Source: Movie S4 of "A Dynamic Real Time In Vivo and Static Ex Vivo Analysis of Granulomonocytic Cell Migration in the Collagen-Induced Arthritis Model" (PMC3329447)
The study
The authors use two-photon microscopy in living, anaesthetised mice to film neutrophils and monocytes (together called granulomonocytic cells, GMC) in the synovial tissue of metatarsophalangeal joints, and combine this with stained tissue sections. Arthritis is induced by immunisation with chicken type II collagen.

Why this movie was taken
It is a higher-magnification view (zoom 3) of GMC in a lysM-EGFP C57BL/6 mouse with arthritis; no drug treatment is mentioned. Green is EGFP expressed from the lysozyme M locus; neutrophils are reported to be bright, monocytes and macrophages dimmer. No collagen signal is listed for this movie. Single panel, displayed in Imaris with a grid. Z-stacks are stated to be 30 s apart for 30 min; the printed clock runs from 0 to about 29 min 45 s over 52 frames (about 35 s per frame). Scale bar 15 µm. The colour bar marked "Time" is not explained.

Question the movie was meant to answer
How do individual bright and dim GMC move and position themselves relative to one another in inflamed joint tissue over half an hour?

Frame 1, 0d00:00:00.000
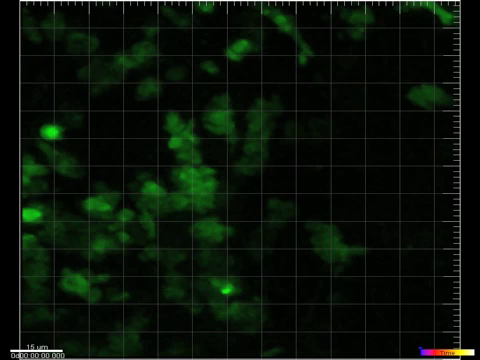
The synovium of this arthritic metatarsophalangeal joint is already heavily infiltrated by myeloid cells, as expected once an immune response to type II collagen recruits them from the blood; a healthy joint filmed in the same study shows only a few labelled cells. In inflamed tissues, neutrophils crawl faster than most immune cells, guided by attractants such as LTB4, chemokines and C5a (PMC9038224), while monocytes arrive, slow down and differentiate into macrophages. Both express lysozyme M, so both carry EGFP; brightness is a guide to identity rather than proof, since depth also dims a cell.

Two compact, bright cells at the left, about 5 µm across at half brightness, are probably neutrophils. A bright body below the central group is smaller, 3–4 µm, and lies in a dim halo, so it could be a shrunken cell, a remnant, or the brightest part of a larger cell. Most labelled cells are dimmer, larger and irregular, fitting monocytes or macrophages, and many press together in a central aggregate whose individual borders are hard to resolve. Some may simply overlap in depth. A slender cell over 20 µm long near the top is stretched out, perhaps migrating or moulded along a matrix fibre or vessel. The right side holds few labelled cells, but vessels, fibroblasts and collagen are unlabelled, so that space need not be empty.

One frame cannot reveal motility. The next half hour tests whether bright cells travel among dim ones that stay put, and whether the aggregate gains or loses members.

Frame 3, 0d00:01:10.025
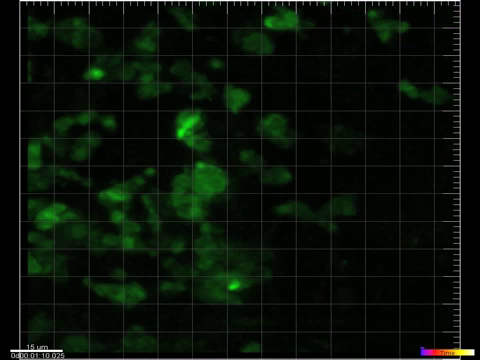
The GMC are remodelling within tens of seconds, and the dim cells take part. A dim cell just above the central group shifts about 9 µm toward the top of the field in same-direction steps, roughly 7 µm relative to the settled bright body below, fitting amoeboid crawling. The large dim cells on the sparse right side draw out into lobes and strands, probably by actin-driven protrusion, so the idea that dim cells mostly stay put already looks weak.

The upper bright cell at the left dims while sending out a process, and the one at the left edge also fades. EGFP is too stable to vanish in 35 s, so spreading or a change in depth is likelier, making brightness a weaker guide to identity. A bright elongated profile now lies across the cells above the aggregate, but its origin is unclear.

The aggregate persists as a rounder mass. The compact bright body below it barely moves against its dim surroundings, suggesting adhesion or engulfment, though overlap remains possible. Tissue drift and 35 s gaps make exact tracks uncertain.

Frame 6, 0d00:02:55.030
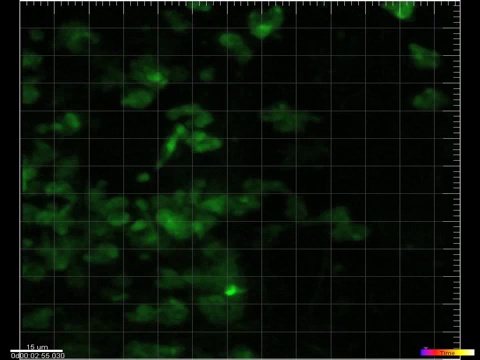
The central aggregate is loosening: over 105 s the rounded mass resolves into several cells spread across a broader band. That favours a transient contact cluster over a fixed one, though cells overlapping in depth could also separate this way.

The bright profile above it now reads as a separate cell. Its upper end holds nearly still while its other end reaches toward the aggregate. It passes through a two-bulged, thin-necked shape and draws out to about 15 µm, probably squeezing through a tight matrix gap.

A dim cell upper right of it travels roughly 14 µm to arch over it, while another in the upper right crawls about 14 µm the opposite way, trailing a tail. Both average near 8 µm/min, neutrophil-like speed, so dimness does not mark slow cells here, and some dim cells may be neutrophils lying deeper. Opposed paths argue against drift, and against one shared gradient. The bright body below stays within about 2 µm, fitting firm adhesion or engulfment.

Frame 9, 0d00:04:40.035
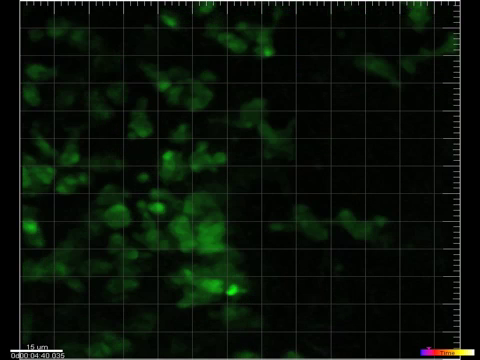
The GMC are moving in bursts. The squeezed cell above the aggregate loses its thin extension and rounds up within about 35 s, then spreads into a broader body with a bright cap. This fits a cell released from a tight gap, although its upper bulge now looks like a separate cell, so the earlier profile may have been two cells in contact.

The dim cell that arched over it probably crawls on, about 18 µm in 105 s, and meets another dim cell. In the upper right, one cell travels about 17 µm with its tail pointing back along its path, while its neighbour moves toward the field edge.

The aggregate contracts back into a denser mass, so its earlier loosening was a fluctuation, not dispersal; contact or chemoattractant signalling could re-gather it. More cells, one fairly bright, now abut the stationary bright body, perhaps attracted to it or simply crossing at another depth. That body's stability, and that of a small spot above the aggregate, argues against tissue drift.

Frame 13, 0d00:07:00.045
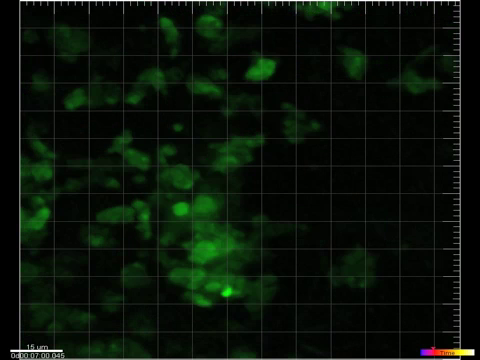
The GMC keep exchanging places around a persistent contact zone. The central aggregate now runs almost without a break into the group around the stationary bright body, which again shifts under 2 µm, so the cluster outlasts its changing shape. A compact bright cell, probably a neutrophil, closes on the aggregate's upper left edge: it moves about 7 µm, over half of it in one 35 s step after making little headway at first. Such uneven approach could reflect local chemoattractants or chance contact.

Near the top, a slender cell pulls its trailing body forward and becomes compact. It brightens as it does so, probably because the same EGFP fills a thicker cell, another warning against assigning identity from brightness alone. On the sparse right side, a thin bridge between two dim bodies fades as the farther one travels roughly 17 µm and spreads, fitting a stretched tail or two cells separating. A round cell left of the aggregate elongates almost in place, so some cells reshape without migrating.

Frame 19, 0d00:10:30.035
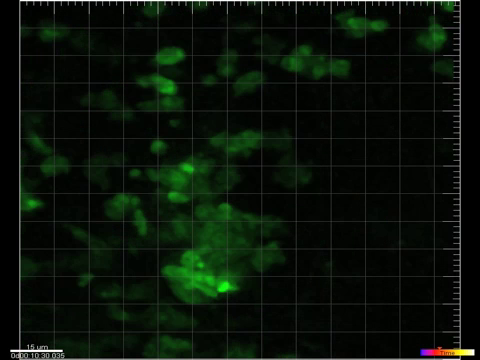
The cluster is reorganising around its anchored members rather than dispersing. Its brightest cells shift from the middle of the aggregate toward the stationary body, where they now pack into overlapping, elongated profiles, while the upper part broadens into a dim mesh. This could be recruitment by local attractants such as LTB4, but cells rearranging in depth would look similar. The stationary body moves only about 2 µm, yet becomes tapered, which slightly favours an adherent live cell over engulfed debris. A slender cell left of the aggregate also stays put throughout, so speeds vary widely among neighbours.

The large dim cell at lower right stretches within 35 s and is gone 35 s later, probably by changing depth, so even this macrophage-like cell was not reliably sessile.

Near the top, an elongated profile gives way to a very bright compact one, then dims as another cell meets it. The two later separate slightly, so not every contact builds a cluster.

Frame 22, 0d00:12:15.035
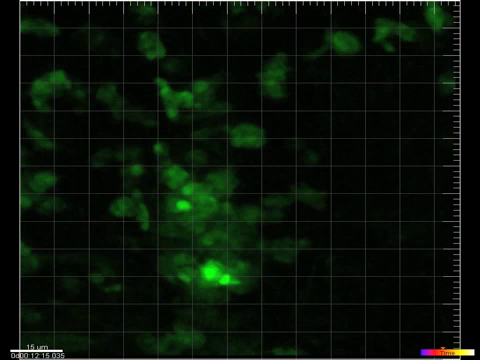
The gathering around the anchored body proves brief. Most of the elongated profiles packed there fade within about 35 s, while one compact cell, probably a neutrophil, becomes steadily brighter against the body. This could be a cell rounding up in firm contact while its neighbours leave or change depth, so it weakens the case for sustained recruitment. The body itself shifts only about 3 µm. A second compact bright cell stays within about 3 µm at the aggregate's upper left, as dim cells rearrange around it. Here the brightest cells are the most settled.

Outside the cluster, GMC keep moving. In the upper right, a dim cell advances about 10 µm with its tail trailing behind. Near the top, another draws out into a Y shape touching a dimmer neighbour, probably extending competing protrusions before committing to a path. A bright cell appears near the left edge and spreads into a dimmer crescent 35 s later. Just above the aggregate, an elongated profile shortens nearly in place, fitting a cell retracting its ends.

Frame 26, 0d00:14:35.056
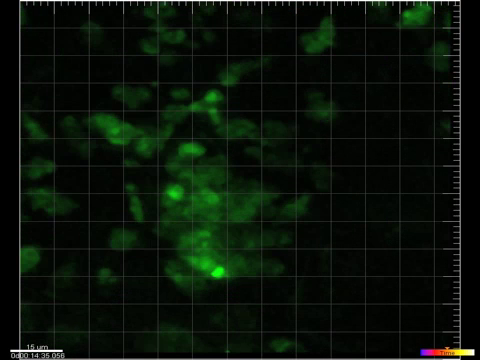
A dim GMC makes a sustained run toward the cluster. The cell last seen as a crescent near the left edge covers about 25 µm in 140 s (roughly 11 µm/min), quickest in its first 35 s, and elongates along its path. It ends against cells bordering the aggregate's upper left. One of these, a small cell, had elongated and shifted about 8 µm, mostly within 35 s, closing the distance to it. Mutual attraction by locally released chemoattractants is possible, but so is a shared matrix path.

Beside the anchored body, the bright compact cell dims and stretches away, so its rounding up was transient and firm contact now looks less likely. The body itself, the slender cell and the small spot above the aggregate all shift about 3 µm the same way. The spot and body had held still early on, so slow tissue movement has since begun to carry settled cells, and it explains much of the second bright cell's 5 µm displacement.

Near the top, the Y-shaped profile gives way to compact forms, then branches again, suggesting repeated protrusion and retraction, possibly by more than one cell.

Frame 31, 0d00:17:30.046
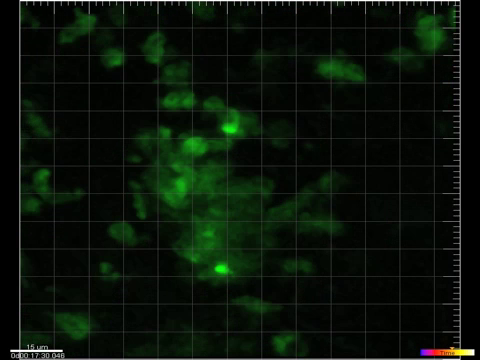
The cluster is turning over: GMC join at one border and leave at others. The dim runner from the left reaches the aggregate's upper left within about 70 s and blends into it, and that border becomes continuous with the cells above. Meanwhile, a slender dim cell emerges beneath the anchored body and crawls about 13 µm away in 70 s, probably having left its lower flank. On the right, dim profiles stretch about 12 µm outward while still touching the aggregate, fitting protrusion or the start of departure. The cluster thus resembles a shared stopping place, perhaps held by adhesion and local chemoattractants, more than a trap.

The second bright cell loses its compact form within 35 s; bright patches later reappear there within a larger, dimmer profile. It may have spread, changed depth or been replaced, so my link between brightness and being settled now rests mainly on the anchored body, which again shifts under 2 µm. Above the aggregate, bright compact forms come and go between frames, most likely through shape or depth changes.

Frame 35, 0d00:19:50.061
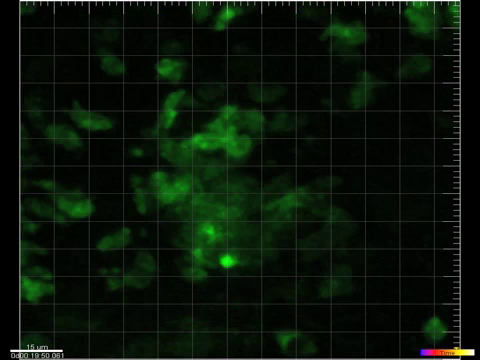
The cluster is now partitioning as well as turning over. GMC along its upper border draw into an interlocking group of elongated profiles, while the signal beneath them thins, leaving two centres of contact joined by dim cells. Local adhesion or short-range chemoattractants could sustain both, although cells shifting in depth could also open such a gap.

Traffic continues around them. The slender cell that left beneath the anchored body crawls about 12 µm farther in 70 s, then gives way to a broader, dimmer profile farther along its course, about 30 µm from the body. It probably kept going while spreading or changing depth, supporting true departure. At the upper left, a dim cell probably runs about 40 µm in five frames, near 10 µm per 35 s (about 17 µm/min), and turns toward the aggregate. Neutrophils move faster than most immune cells (PMC9038224), so a cell this quick may be one despite its dimness. Another from the lower left appears to approach, though crowding makes both tracks tentative. A neighbour near the top stretches and rounds again almost in place, so protrusion need not produce travel.

The anchored body rounds up and shifts about 3 µm, partly with the drift of other settled cells. On the right, the outward profiles spread into faint arcs without clearly detaching, so departure there remains unproven.

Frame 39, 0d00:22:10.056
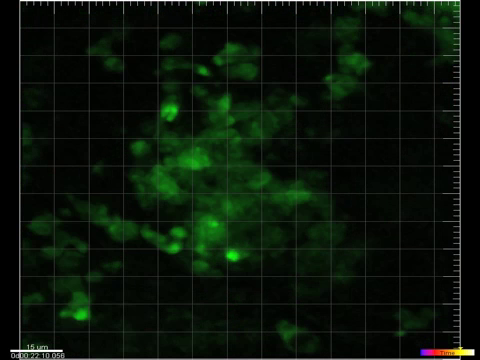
GMC now converge on the cluster from its left side, some in single file. A dim cell elongates, meets the slender cell ahead within 35 s, then a bright tapered front moves past toward the anchored body. If this is one cell, it covers about 30 µm in 140 s, with most progress in the first 70 s. Its front slows and forks about 15 µm short of the body while dim cells line up behind. Neutrophils elsewhere relay recruitment through LTB4, but a shared matrix track would also produce a file, and the fork could be two cells.

At the upper left, the fast dim cell that had turned inward completes its approach: it runs about 17 µm in 70 s, briefly rounds up and brightens, then merges with the aggregate's border. The interlocking upper group loosens into a dim mesh that largely refills the gap, so the partition I described was transient.

Near the top, a cell moves about 14 µm toward the cluster while the anchored body shifts about 2 µm the opposite way, so it is crawling rather than carried by the tissue. Arrivals outnumber visible departures here, favouring renewed recruitment.

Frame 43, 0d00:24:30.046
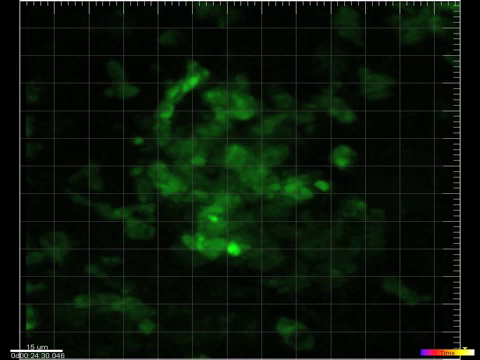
The file of GMC from the left has reached the anchored body, but only its front completes the trip. The bright lead crosses the last 15 µm or so in about 105 s, trailing a thin tail, and ends in a compact group against the body. The dim cells behind spread and stay back. This strengthens the case for directed approach, perhaps by local chemoattractants, but a shared attractant or track does not keep the file together.

At the upper left, the compact bright cell elongates, and cells from above apparently join it to form a curved chain about 25 µm long. Its curve around an unlabelled space suggests guidance by a vessel wall or matrix, though neither is visible.

On the right, a compact cell appears beyond the aggregate's tip and brightens almost in place. It may have detached from the stretched profile there or risen into view. A rounder cell farther out also appears and stays put. The anchored body and the nearby small bright spot shift about 2 µm together, again fitting tissue drift.

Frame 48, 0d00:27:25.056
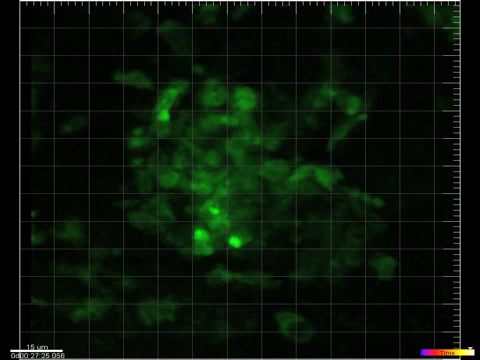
The GMC that reached the anchored body do not stay. Within about 35 s their bright bulk lies at the end facing away from the body. They then pull into elongated profiles leading to the small bright spot, and finally into a compact cell about 10 µm from the body, across a darker gap. The file behind has faded into dim cells. This weakens my case for a strong local attractant, though cells changing depth could also open the gap. The body and the spot again shift about 2 µm together, matching tissue drift.

Other settled cells also switch state. On the right, the rounded cell outside the aggregate stays within a few micrometres for about two minutes, then probably stretches to about 17 µm, pointing away. At lower right, a slender cell crawls about 11 µm in 105 s, rounding up on the way, then stops. Below the cluster, a dim cell with an unlabelled centre moves no more than the drifting body, as a resident macrophage might, so dim GMC include both movers and residents.

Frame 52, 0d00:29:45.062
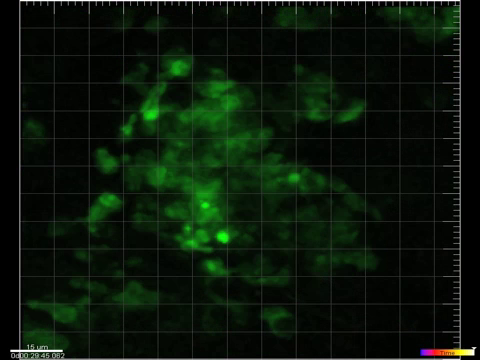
GMC are still arriving as the half hour ends. A dim cell enters from the left edge and covers about 22 µm relative to the settled cells in 105 s (roughly 12 µm/min), nearly half of it in one 35 s burst with its tail trailing. It then slows only a little and swings its long axis as it nears the cluster. The anchored body, small bright spot and ring-shaped cell jump together about 3 µm the opposite way in the last frame, so this is true crawling, and the jump exaggerates its apparent slowing. Another cell probably comes from above, rounding up and brightening near the upper border.

The compact cell that had left the anchored body spreads, brightens in elongated profiles, then breaks into dimmer patches, probably by reshaping, cells separating or depth change. On the right, the aggregate's tip rounds into compact bodies rather than departing.

Overall, the cluster persists and enlarges while its visitors turn over, fitting repeated, local recruitment with weak retention. Dim GMC include the fastest movers; among bright objects, only the anchored body at the cluster's edge and the small bright spot beside it look settled, and their identity and viability remain unproven.

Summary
Lysozyme M-EGFP GMC in this arthritic synovium crawl in bursts, presumably by actin-driven protrusion, and repeatedly stop at shared contact sites. At 0:00 scattered cells surround a small central aggregate. It loosens by 2:55, contracts by 4:40, and is a larger continuous mass by 14:35. At 22:10 and 29:45 a broad, dim mesh extends upward and to the right. Labelled signal covers about a quarter of the tissue within 15 µm of the cluster's centre at the start and about 70% from 14:00 on, while cover beyond 45 µm does not rise, so cells in view accumulate locally, although slow movement in depth could add to this. Visitors turn over: a dim cell runs in from the left (12:15–14:35), another leaves beneath the bright body (by 17:30), and a file approaches that body (22:10–24:30), but its leading cells do not stay (27:25). Tracked cells often average 8–12 µm/min, and one probably reached about 17 µm/min (17:30–19:50). The bright body moves only about 3 µm or less between notes but about 20 µm overall, almost all after the first 10 min. A small spot beside the cluster moves nearly as far in the same direction, so the body is anchored relative to drifting tissue rather than fixed in space. Local attractants and weak adhesion could explain this behaviour; neither is visible.

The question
The movie answers this partly. Dim GMC do not simply sit still: several run 14–40 µm (2:55, 4:40, 14:35, 19:50, 29:45), while others reshape in place or move only with the tissue (27:25). Bright cells also vary: the body at the aggregate's lower edge stays settled beside changing neighbours (0:00, 4:40, 14:35, 22:10, 29:45), but other bright profiles move, spread or dim. Bright and dim cells intermingle without a stable arrangement. Brightness changes with shape and depth, so these frames cannot separate neutrophil from monocyte behaviour, and the fastest dim cells may be neutrophils. Crowding, 35 s gaps and depth overlap make many tracks tentative.

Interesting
First, the aggregate grows despite visitor turnover, and a companion lower-magnification movie of an arthritic joint shows a compact cluster assembling within about 40 min. This resembles neutrophil swarming, in which cells can also leave transient clusters (PMC9038224). In zebrafish wounds, swarms form around a rounded, non-motile pioneer neutrophil (PMC8298094), but the settled bright body here stays at the cluster's edge, with cells on one side of it, so it is a poor candidate for the focus. Confidence is low to moderate, because depth drift could mimic growth. A viability dye, drift-corrected 3D tracking and LTB4-receptor blockade would test it.

Second, cells approach in file (22:10) and form a curved chain around an unlabelled space (24:30). Vessels or collagen may guide them, although neutrophils in tissue are described as mostly steering by attractants rather than predetermined paths (PMC9038224). The arrangement is fairly clear; its cause is uncertain. Second-harmonic imaging and a vessel dye would show whether tracks match these structures.

Third, compact cells brighten and spreading cells dim within 35 s (1:10, 7:00, 22:10), too fast for new EGFP synthesis to explain. Redistribution through cell thickness or depth change is likely, so single-frame brightness may misclassify cells. I am confident about the change, less about its cause. Integrating EGFP over each cell's volume, with Ly6G and monocyte markers, would test this.

